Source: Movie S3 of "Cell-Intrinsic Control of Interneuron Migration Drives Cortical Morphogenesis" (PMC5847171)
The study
The authors delete the deglutamylating enzyme CCP1 (Agtpbp1) from newborn mouse forebrain GABAergic neurons with Dlx5/6-Cre-GFP (CCP1 cKO), and compare how wild-type (WT) and cKO cortical interneurons migrate.

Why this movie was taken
To follow the centrosome in migrating cells. Medial ganglionic eminence explants from E13.5 WT or cKO embryos were electroporated with PACT-mKO1, a centrosome marker, and grown on a feeder layer of cortical cells from same-age embryos. The image is greyscale: a compact bright spot is the expected centrosome signal; fainter signal outlines the cell, but whether this is diffuse PACT-mKO1 or another channel is not stated. There are two recordings, WT and cKO, each 1 h; they appear to run one after the other, WT first (order inferred, no labels seen in the two frames checked). Confocal z-stacks; the general methods give one every 5 min. No clock or scale bar seen in those frames.

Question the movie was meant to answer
How are the centrosome and the nucleus positioned relative to each other as an interneuron migrates, and does this differ between WT and cKO cells?

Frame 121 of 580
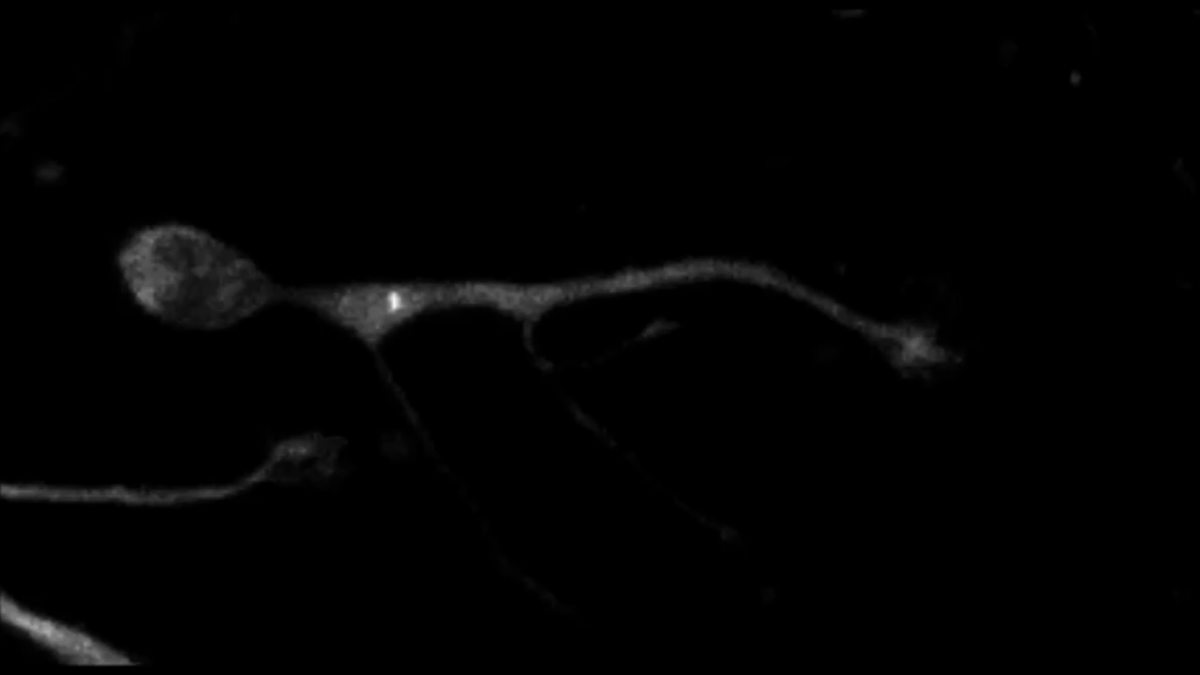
A cortical interneuron migrates in steps: its leading process explores and branches, a swelling forms ahead of the soma and receives the centrosome, and then the nucleus moves forward into it (nucleokinesis). In other work on these neurons, microtubules and dynein linking nucleus to centrosome pull from the front, while actomyosin contraction squeezes from behind (PMC7642122, PMC7490296). CCP1 trims glutamate chains from tubulin and from some other proteins, including myosin light chain kinase, so its loss could disturb either force. The movie tests this by tracking the PACT-mKO1 centrosome against the nucleus.

This WT cell appears poised between the two halves of a step. The centrosome already sits in a swelling well ahead of the rounded soma, separated from it by a narrow neck about as thin as the leading process. The nucleus is unlabelled, but it almost certainly fills that soma, since no other part of the cell is wide enough, and it would have to deform to pass the neck. Ahead, the leading process ends in a spread growth cone, and thin side branches leave from the swelling and from a second, smaller widening. One frame cannot show whether the nucleus is about to advance or is stalled.

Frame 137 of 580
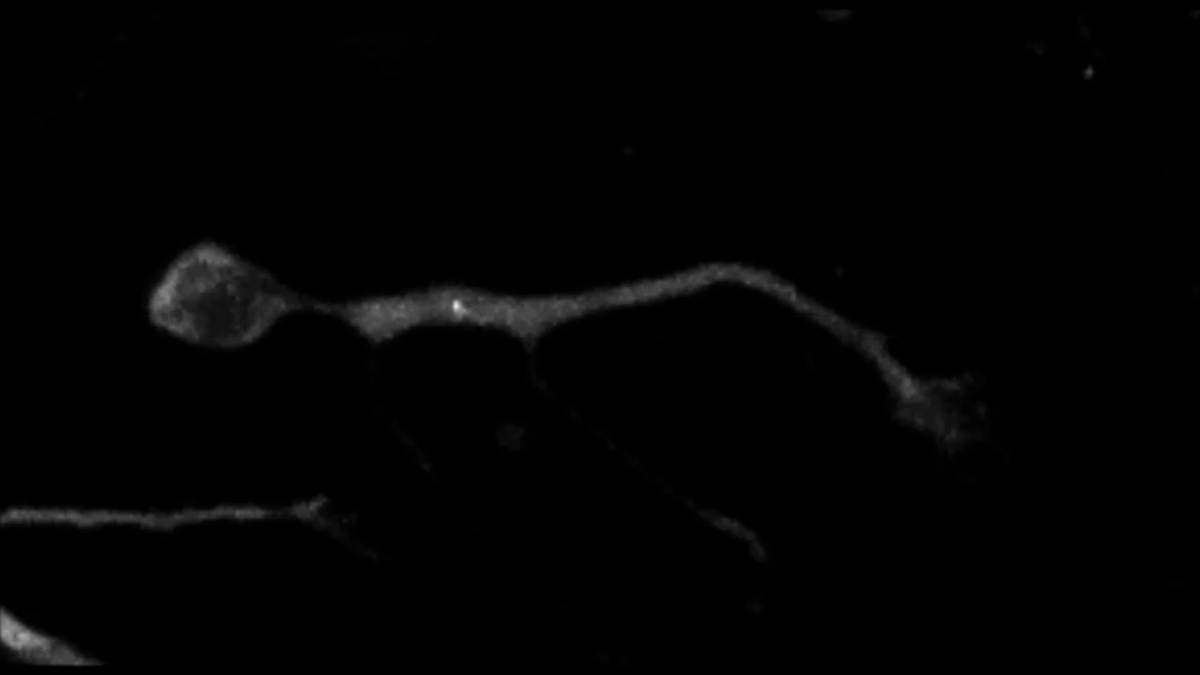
The centrosome is running further ahead, and the nucleus follows more slowly. Measured against the bases of the two side branches, which have barely moved, the PACT-mKO1 spot has left the first branch point and now lies about halfway to the second. The soma has advanced only about half as far, so the gap has widened. This cell is therefore still in the leading phase of its step, not in nucleokinesis.

Cytoplasm has filled the stretch between the branch points, merging the swelling into a longer, thicker compartment. A dim rounded zone in the soma, rimmed by cytoplasm, is probably the nucleus, still behind the thin neck. The soma's modest advance could reflect pull through microtubules, rear contraction or both; neither force is labelled here.

The growth cone has advanced, turned and spread. The looping side branch has disappeared and the one nearest the soma has faded, perhaps retracting or leaving focus, while another has lengthened slightly.

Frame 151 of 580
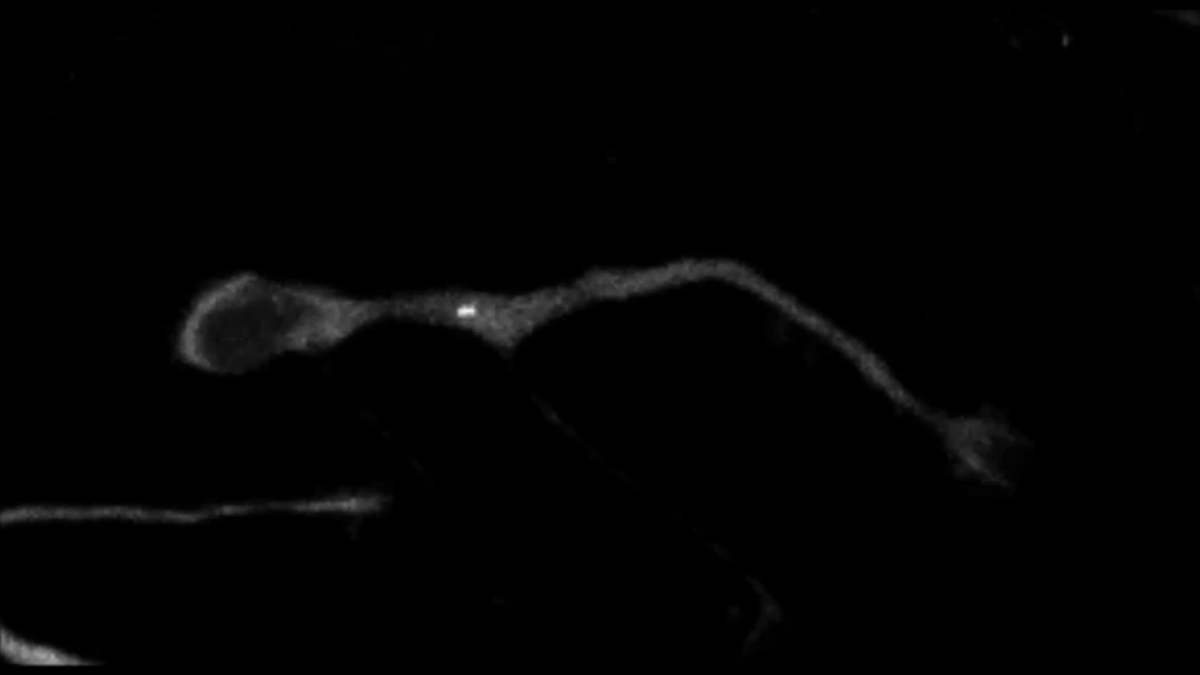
The centrosome nearly pauses while the soma creeps forward behind it. The probable nucleus, now a clearer dim oval, and the soma's rear have each advanced about three times as far as the PACT-mKO1 spot, but only by about a quarter of a nuclear length, so the gap has shortened only slightly. This is slow following, not yet a nuclear jump, and the nucleus still lies far behind the centrosome.

The main change is in the path ahead of it. The thin neck has opened and filled with cytoplasm, which forms a cone in front of the nucleus, while the stretch just behind the centrosome has thinned. The soma has probably merged with the back of the swelling, so the constriction has moved forward along the process and still lies between nucleus and centrosome. A cytoplasmic crescent caps the nucleus behind, but without a myosin marker it does not demonstrate rear contraction.

The growth cone keeps advancing. The side branch nearest the soma has lost its visible base, consistent with pruning, while the other persists and its tip has extended and splayed.

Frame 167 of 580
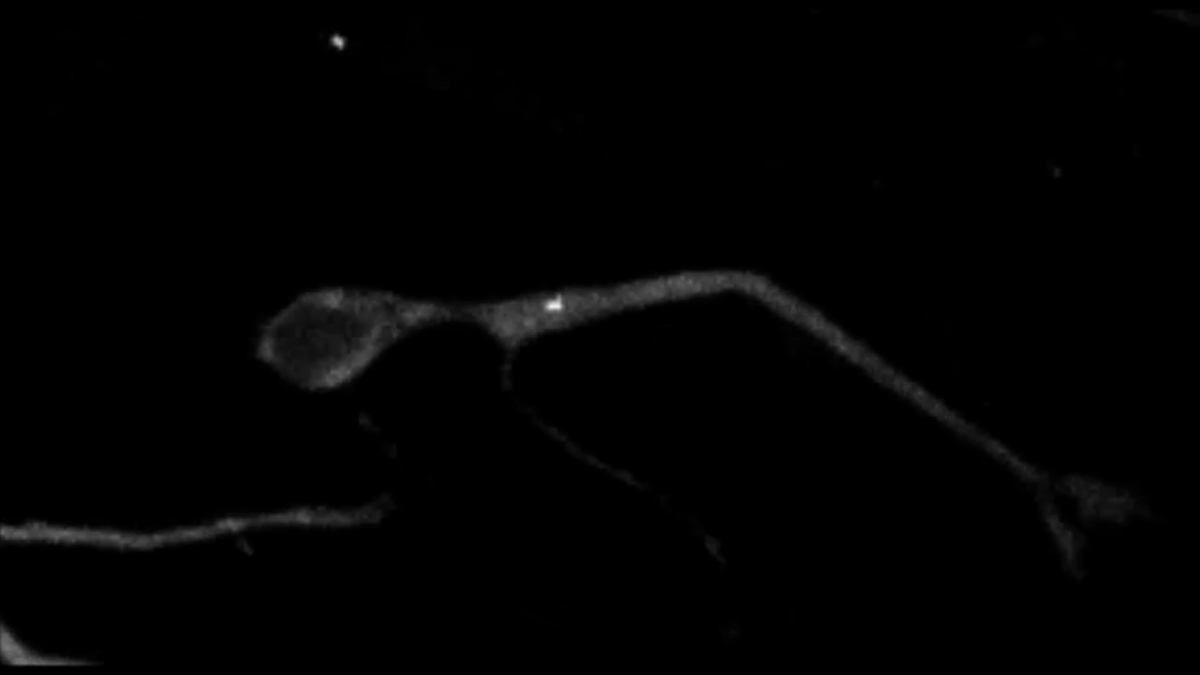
Nucleus and centrosome now travel forward together. The probable nucleus has advanced by over half its own length, and the PACT-mKO1 spot somewhat further, taking it beyond the base of the remaining side branch, so the gap between them has changed little and, if anything, widened. A narrow neck again separates the soma from the swelling, now just behind that branch base, so the nucleus still has a constriction to pass.

Matched movement would fit a nucleus towed by microtubules linked to the centrosome, but rear contraction keeping pace would look the same. The rear cytoplasmic crescent has thinned to a small point, while cytoplasm now lines the nucleus's sides and front. The nucleus remains rounded and has yet to squeeze through the neck.

The growth cone has advanced again and split into two arms, probably starting a new branch and a choice of direction. The older side branch keeps its base but has lost its splayed tip, suggesting retraction, though focus could contribute.

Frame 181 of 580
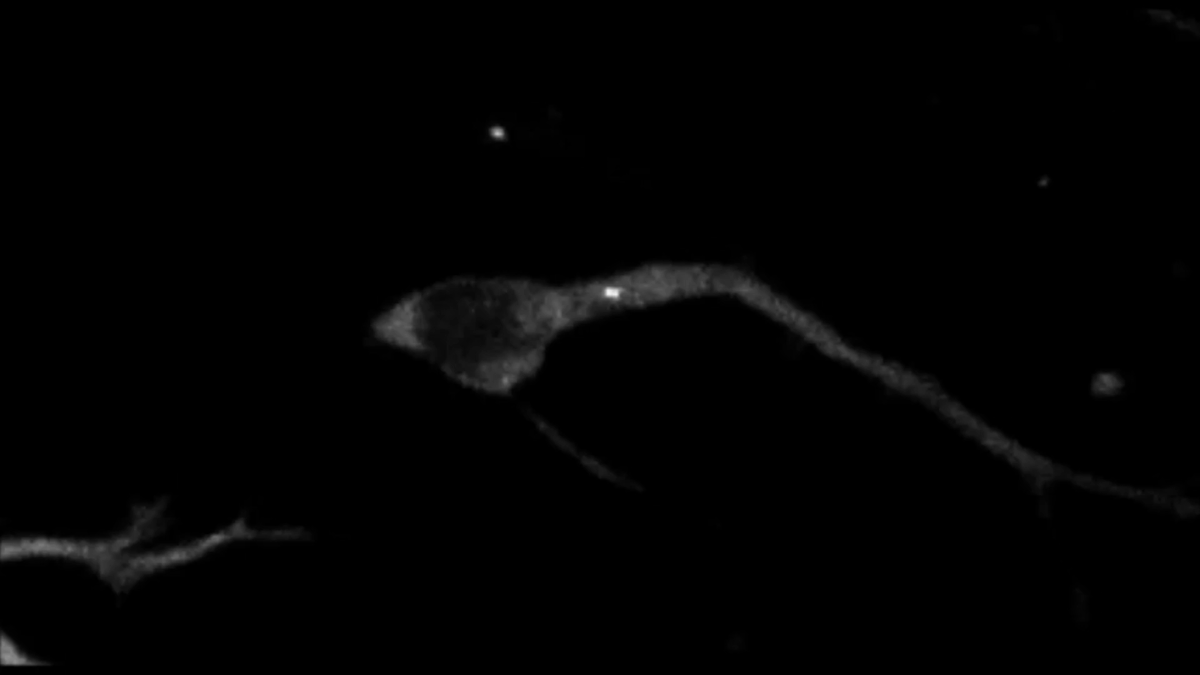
Nucleokinesis is now under way: the probable nucleus has moved more than its own length, over twice as far as the PACT-mKO1 centrosome, and the gap between them has shrunk by over a third. It now occupies the site of the former neck and has reached the base of the side branch, which arises from the soma's underside. The neck has widened around a still broad, oval nucleus; any tight squeeze happened between these frames.

The centrosome still leads, so a pull along microtubules toward it remains possible, but the shrinking gap argues against towing at fixed length. The nucleus has also outrun the rear membrane, leaving a cone of cytoplasm behind it. The advancing rear edge alone therefore did not push it, though actomyosin contracting within that cone could have.

Ahead, one growth-cone arm has extended as a thin process beyond the field. The other has dimmed to a short base with a faint fragment further out along its line, so it has thinned or left focus, and it is too early to say that the cell has given it up. The older side branch is shorter, consistent with continued retraction.

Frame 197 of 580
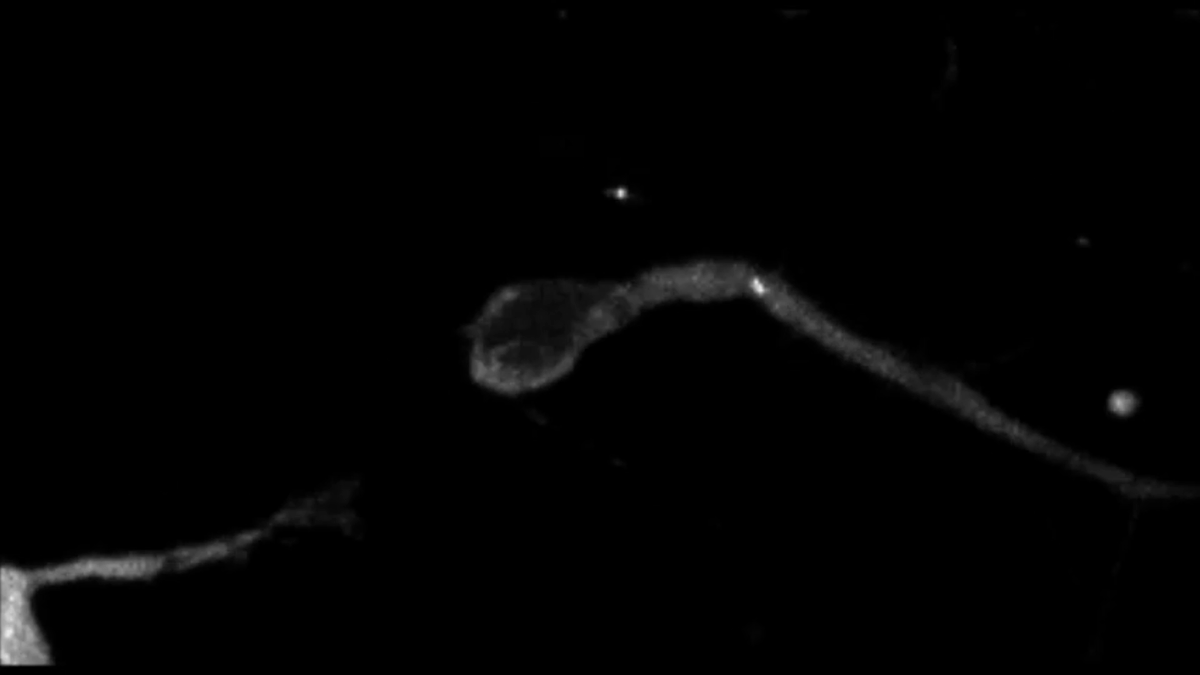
The cell has closed one step and begun the next: the PACT-mKO1 centrosome has raced ahead again, moving about twice as far as the probable nucleus, so their gap has grown by about half. The centrosome now lies at the front of the swelling, where it narrows into the leading process. With its earlier catch-up, the nucleus thus alternates with the centrosome, as expected for saltatory migration.

Behind, the cytoplasmic cone has gone and the soma's rear is rounded, having advanced further than the nucleus. Rear retraction therefore followed the nuclear jump, probably through actomyosin contraction. The dim nuclear zone tapers toward a narrowing neck, which could mean it is being pulled forward, although shape alone cannot separate pull from squeeze.

The older side branch has broken into faint fragments, through retraction or focus. The weaker growth-cone arm persists as a faint, continuous thread from its branch point, so the cell still keeps two directions open. A neighbouring cell's forked process now appears unbranched and ends in a spread growth cone slightly further forward, which could mean that it has withdrawn a branch.

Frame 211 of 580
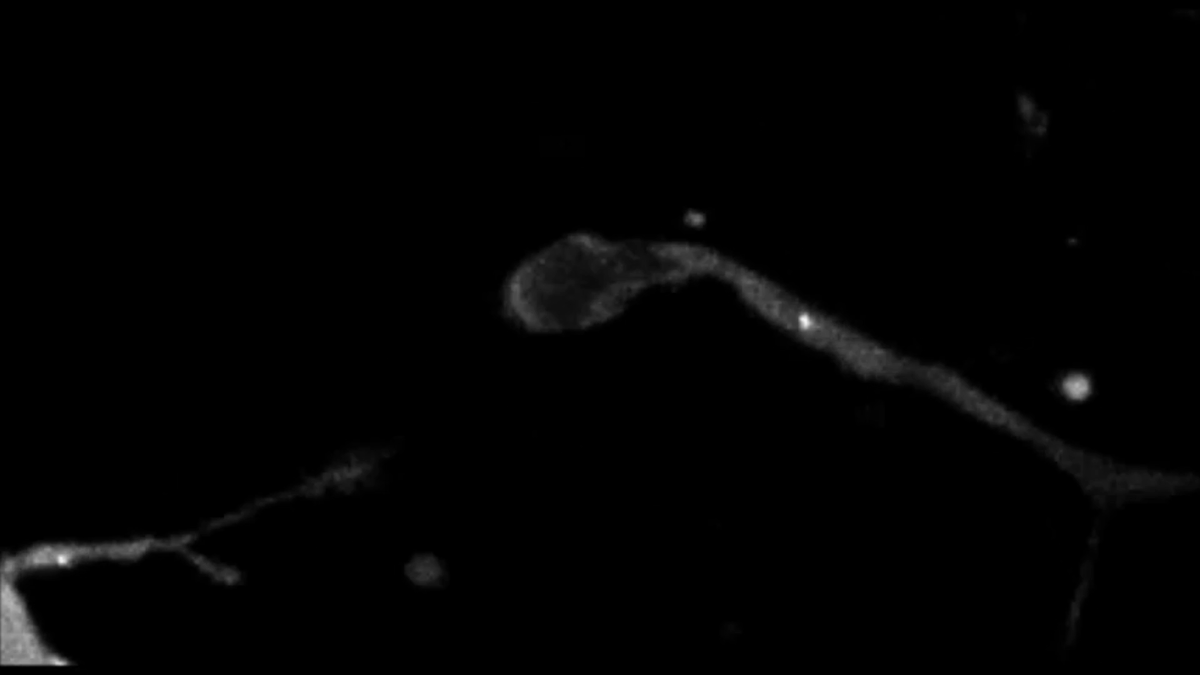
The nucleus and the PACT-mKO1 centrosome again advance together, at similar speeds, so the gap stays about as wide as after the last jump. The cell remains in the leading phase. The centrosome has entered the leading process, and the swelling has re-formed around and beyond it, leaving a narrower neck in front of the soma.

The probable nucleus is now pear-shaped, its dim tapered front pushing into that neck with cytoplasm along its sides. The soma's rear follows at about the same pace, with only a thin crescent of cytoplasm behind the nucleus. A tapered front fits pull through microtubules, but rear contraction pressing the nucleus into a narrow path could shape it the same way.

Both cells are still exploring: the faint side branch of the leading process has brightened and now leaves a widened branch point, so it has probably filled with cytoplasm, and the neighbour now shows a short second branch. A bright spot in the neighbour's leading process is probably its centrosome, also ahead of its soma.

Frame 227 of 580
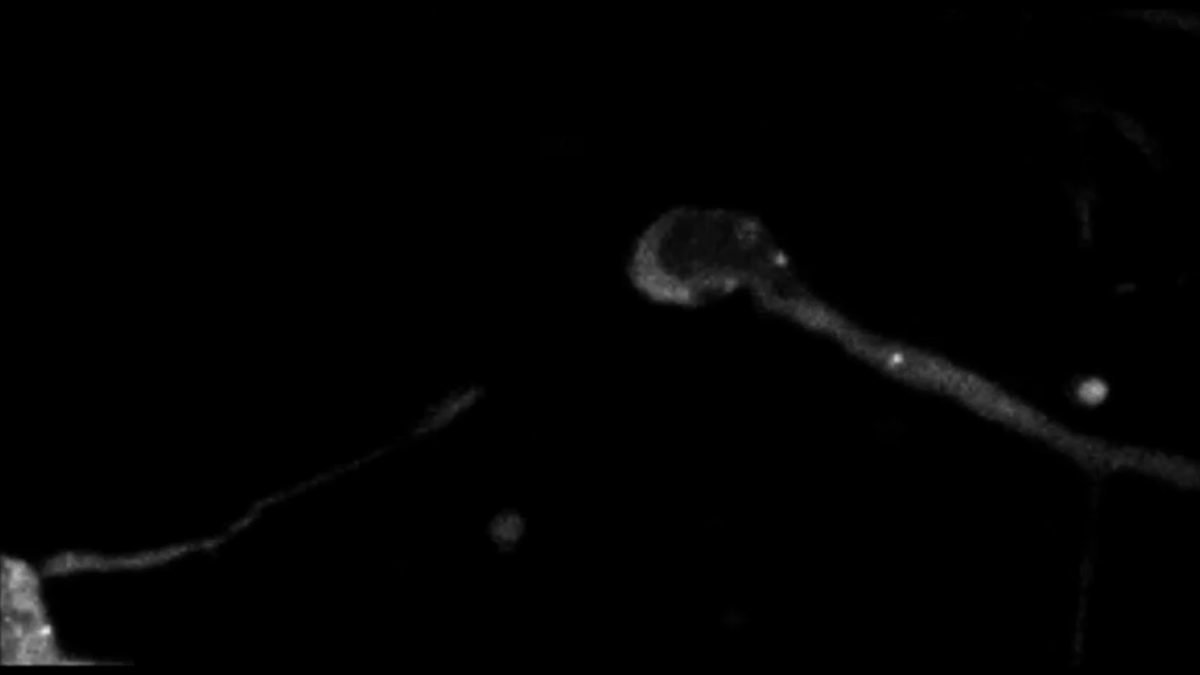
A second nuclear catch-up is under way: the probable nucleus has advanced by roughly its own length, about a third further than the PACT-mKO1 centrosome, so their gap has shortened slightly. Both keep moving, so the alternation is one of speed, with the centrosome still well ahead in the leading process.

The nucleus has lost most of its pear-shaped taper and now fills a blunt, oval soma where the neck had been, so the deformation was largely transient. Cytoplasm has thickened behind and beneath it, which would fit forward pull on the nucleus or contraction there.

A second compact spot lies at the nuclear front, but it is not a centriole that has split off. A bright particle outside the cell has been drifting forward alongside it for several stacks, and its path now crosses the soma. The spot further ahead remains the centrosome.

The neighbour has lost its short branch and extended its main process. Its bright spot has left that process, and one now lies in the cell body, so calling it a leading centrosome is doubtful.

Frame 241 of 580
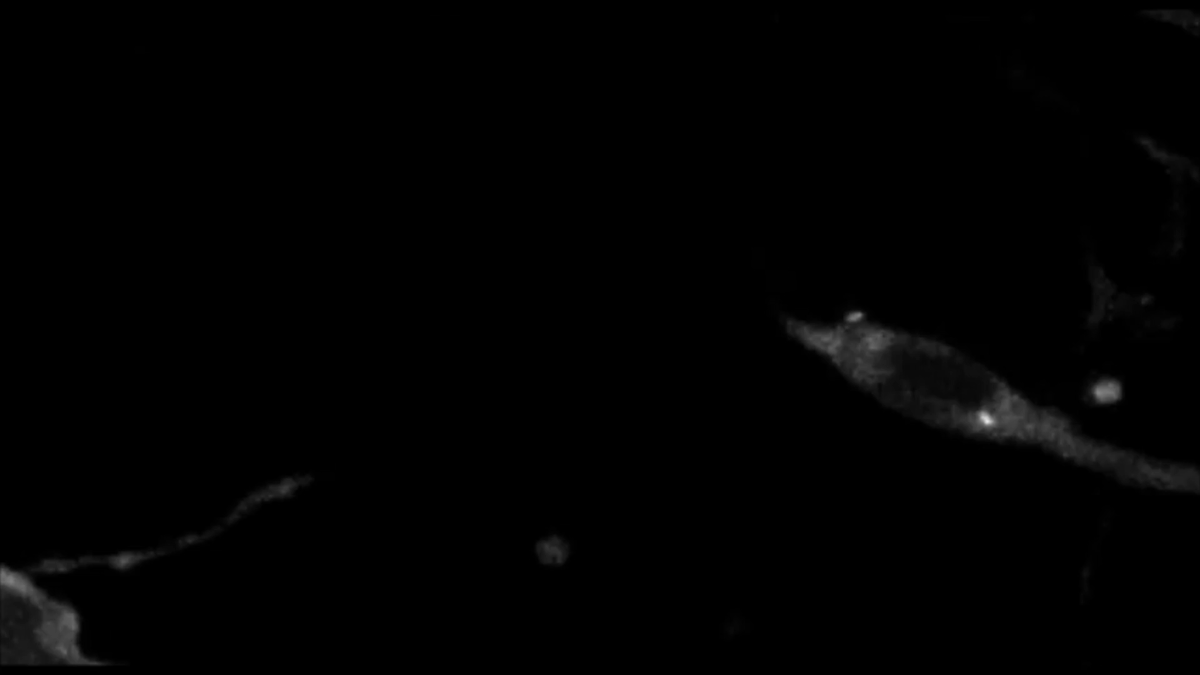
The probable nucleus has made its largest jump so far, about two of its own lengths. It moved more than twice as far as the PACT-mKO1 centrosome, and their gap shrank by roughly 70%. The centrosome now sits at the nuclear front, so this catch-up is nearly complete.

The nucleus also outran the soma's rear, leaving a tapered cytoplasmic tail. That again argues against simple pushing by an advancing rear edge, and fits pull toward the centrosome or actomyosin contraction in that tail. The process has widened into a spindle-shaped soma around the nucleus.

The second spot is now at the soma's upper rear edge, having continued its steady drift at the same pace while the nucleus overtook it. That is the behaviour of a particle outside the cell, so the spot at the nuclear front can be taken as the centrosome and the closing of the gap is real.

The side branch has faded further. The neighbour's main process has retracted by about a third while its soma has advanced, so that process was not a settled choice.

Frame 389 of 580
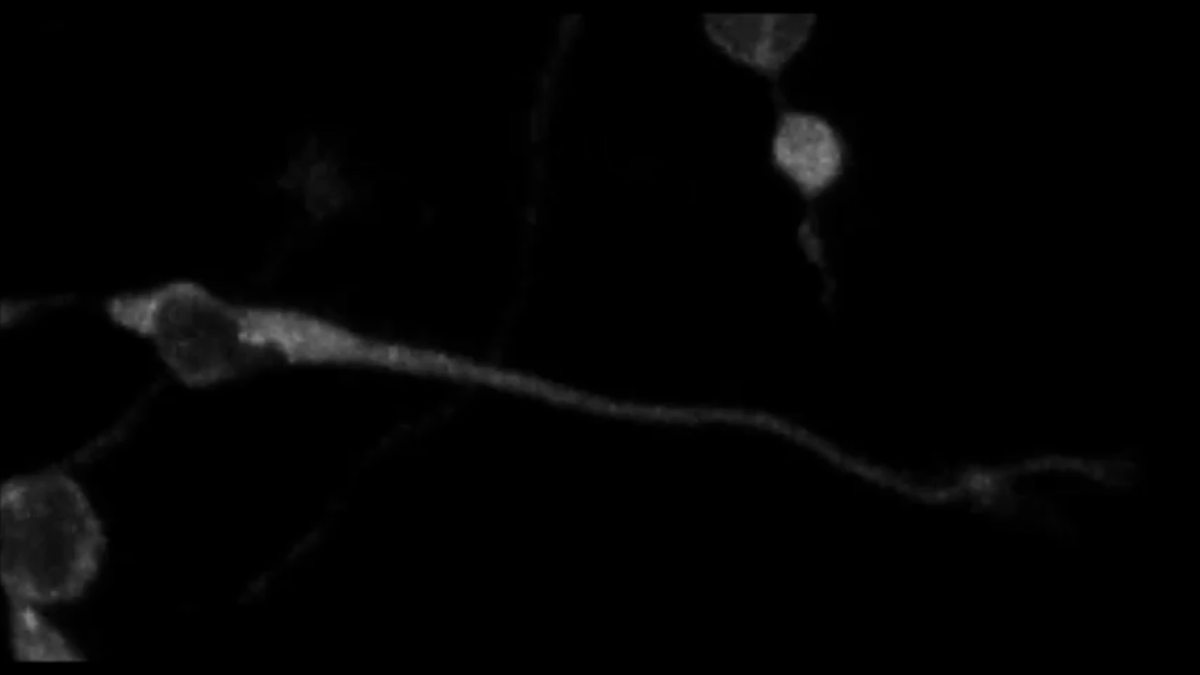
This is a CCP1 cKO cell in a new recording, so nothing here continues the earlier steps. Before the switch, the WT nucleus advanced by another full length but its centrosome went further, nearly doubling their gap and opening another step.

The new interneuron is polarised and appears to be between nuclear jumps. Its probable nucleus is a rounded, dim zone bulging to one side, with cytoplasm behind it and a tapering swelling directly in front, without the thin neck of the first WT view. That could mean the nucleus has just caught up or the swelling is still forming.

Only weak puncta are visible in the bright cytoplasm at the nuclear front. One of them may be the PACT-mKO1 centrosome, but none stands out as clearly as the WT spot, so its distance cannot be judged firmly. The long leading process branches only near its tip, so the cell can still extend and explore. One frame shows no genotype effect.

